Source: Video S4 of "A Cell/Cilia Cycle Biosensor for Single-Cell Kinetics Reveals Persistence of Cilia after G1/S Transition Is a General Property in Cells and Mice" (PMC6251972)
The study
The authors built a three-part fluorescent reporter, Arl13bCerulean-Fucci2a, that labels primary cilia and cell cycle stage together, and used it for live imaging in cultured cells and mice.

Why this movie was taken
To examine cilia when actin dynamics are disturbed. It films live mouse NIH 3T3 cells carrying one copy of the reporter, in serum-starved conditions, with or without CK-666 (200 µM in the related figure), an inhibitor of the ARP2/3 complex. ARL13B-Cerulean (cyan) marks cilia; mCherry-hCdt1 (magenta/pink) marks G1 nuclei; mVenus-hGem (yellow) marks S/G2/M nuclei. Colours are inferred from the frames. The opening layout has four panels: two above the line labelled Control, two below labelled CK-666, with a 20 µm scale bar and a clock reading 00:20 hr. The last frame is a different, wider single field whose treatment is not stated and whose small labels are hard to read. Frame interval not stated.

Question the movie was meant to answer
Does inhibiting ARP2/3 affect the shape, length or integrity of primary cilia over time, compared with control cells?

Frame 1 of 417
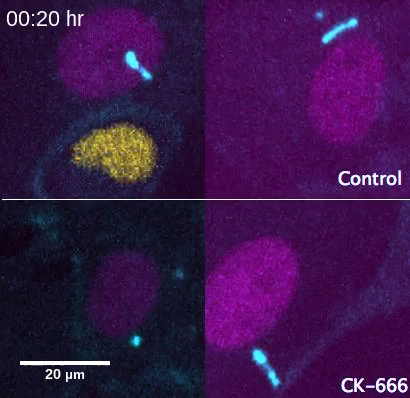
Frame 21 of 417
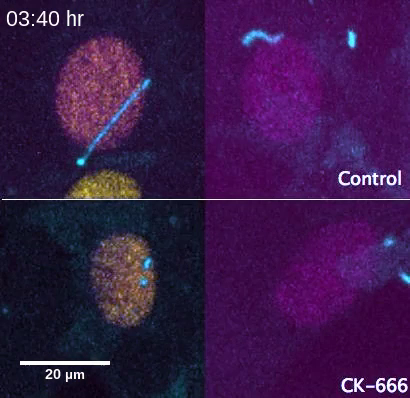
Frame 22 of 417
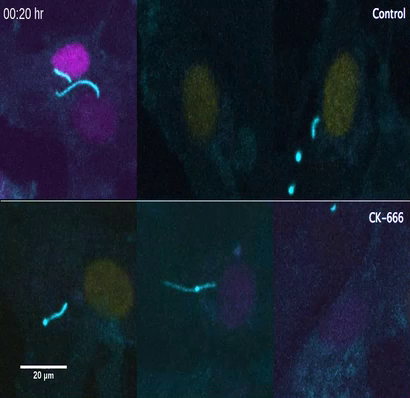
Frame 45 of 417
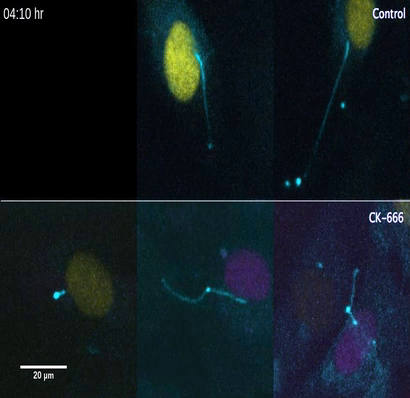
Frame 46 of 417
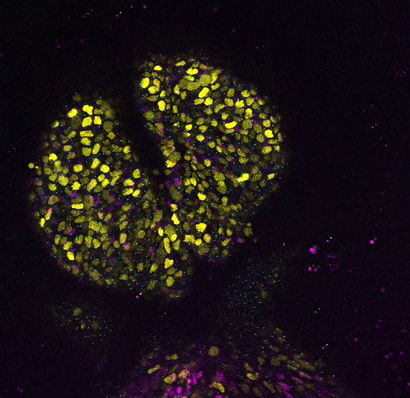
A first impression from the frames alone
Cilium drawn out to about 46 µm while its far end stays beside two immobile ARL13B bodies. Seen: the cilium starts at about 7 µm, the nucleus moves away, the shaft thins and dims, and the far end stays close to two nearly stationary ARL13B bodies late in the clip. Established: normal fibroblast cilia are only a few micrometres long and axonemes grow slowly. Inference: the tip may adhere to the substrate or to those bodies, so that migration pulls ciliary membrane into a tether, perhaps with little axoneme inside. A cilium acting as a trailing mechanical anchor would be a different behaviour from signalling-driven length control.

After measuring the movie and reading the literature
Fibroblast cilium drawn into a long thin thread
In one untreated fibroblast moving across the dish, the cilium lengthens from about 5 to about 45 micrometres in four hours, and from 9 micrometres onward it gains far less marker protein than length, as if existing membrane were being drawn out; whether the cell's movement causes this was not tested.

What could not be tested comes first: the files contain no axoneme marker, no view of the substrate, no force measurement and too few cells to compare moving with stationary ones. What follows describes shape and brightness, and the mechanism is inferred.

A primary cilium is a microtubule core wrapped in membrane, and ordinary growth adds to both. In the right-hand control panel a fibroblast with a yellow (S/G2/M) nucleus moves up the frame while its cilium goes from 5.0 to 45 µm in 230 min, 25 µm of it in one hour. This comes from the native clip, mmc6; the main file squeezes it unequally and would give 61 µm.

Two phases differ. In frames 1-8 the cilium reaches 8.8 µm while its ARL13B signal nearly doubles, which fits growth or better focus. From then on length rises fivefold while signal rises 19% at its raw maximum; correcting crudely for fading of a neighbouring bright body gives 30-48%. The shaft thins and a bright proximal piece of 6-9 µm remains. That is what spreading of existing membrane would look like. The second followable control cell also gains signal early, then lengthens from 12 to 30 µm with a nearly flat sum. So 2 of 2 cells, in one clip, show late dilution.

The anchoring claim is weaker. In the fastest phase the base moved 15.6 µm forward but the tip also moved 8.1 µm rearward, and the bright bodies were moving. Over the whole clip the tip supplies about a third of the lengthening. Only in the last 100 min does the tip stay within about 2 µm while the base moves 9.2 µm. In the second cell the tip was carried forward 12 µm before lagging. A permanent anchor fails in both cells; drag, or attachment acquired late, remains possible. The tip never visibly merges with the nearest body.

Real growth remains a serious rival: starvation and extra ARL13B lengthen cilia, and a CK-666 cilium in the same clip is very long without comparable nuclear travel. Acetylated tubulin alone would be a poor test, since ARL13B-GFP lowers acetylation.

Fig 4 and the passages read do not describe this thread; controls are called orderly and plotted to about 16 µm. The Discussion does propose that scission matches membrane to axoneme growth. The nearest paper opened shows adhesion between cilia, not drawing out. I rate this a modest new case of known membrane behaviour, mechanism untested.

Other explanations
1. Real growth of a long cilium under serum starvation with extra ARL13B (about 0.3). For: tip movement of its own supplies about one third of the lengthening; early content rises in 2 of 2 cells; the paper reports serum-starved elongation and 1.48x longer cilia in homozygous fibroblasts; long CK-666 cilia with little nuclear travel. Against: content stays nearly flat while most length is added; about 25 µm/h is very fast for an axoneme (established knowledge); Fig 4D control lengths are at or below about 16 µm.
2. Tip joined to, or pulled toward, the two ARL13B-bright bodies (about 0.15; can coexist with drawing). For: the tip approaches the nearer body and stops beside it; stable cilia-cilia adhesions are known. Against: a visible gap remains.
3. Trailing retraction fibre carrying ARL13B rather than cilium (about 0.05). For: thin, straight, trailing. Against: continuous in time with the short bright cilium and keeps a tip dot.
4. Artefact: unequal rescaling is real and was corrected; splicing inside the panel is not supported. Tilt out of the plane could hide a few micrometres early and may explain the early rise in signal, but is unlikely to explain 40 µm.

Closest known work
Nearest opened: PMC3541541 (by passages): stable adhesions between cilia of neighbouring MDCK cells, lasting hours. Same: a ciliary membrane can be held by an outside contact. Different: no drawing out by a moving cell in the passages found. What is left as new: two control fibroblasts in one clip whose cilia lengthen and thin with little late gain in ARL13B.
PMC6251972 (source, opened): same clip; growth, scission and bulges, not this.
PMC6699714 (by passages): live whole-cilium shedding in IMCD3; elongation there is a motion artefact.
PMC6219037 (by passages): ARL13B:GFP glioma cilia are long, extend and retract, and excise tips; no held thread found.
PMC4518615 (full abstract): ARL13B-GFP lengthens zebrafish cilia and lowers tubulin acetylation; supports rival 1.
PMC8230032, PMC3539729, PMC7105448 (search abstracts only): leukocyte membrane tethers of 20 µm; cilia drawn into an electrode; trapped cilia. Search limited to nine queries.

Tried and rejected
Main file's bar used directly: rejected, unequal squeeze. 'Bodies immobile throughout': rejected. Content constant from frame 1: rejected, it rises early in 2 of 2 cells. Permanent tip anchor: rejected in 2 of 2 cells. Splice: panel changes are smooth. Long-cilium search in mmc2 and mmc3 captured plasma membrane, so absence there means nothing. First middle-panel thresholding was unstable and replaced by path tracing with eye-seeded ends. CK-666 cilia were judged by eye only.

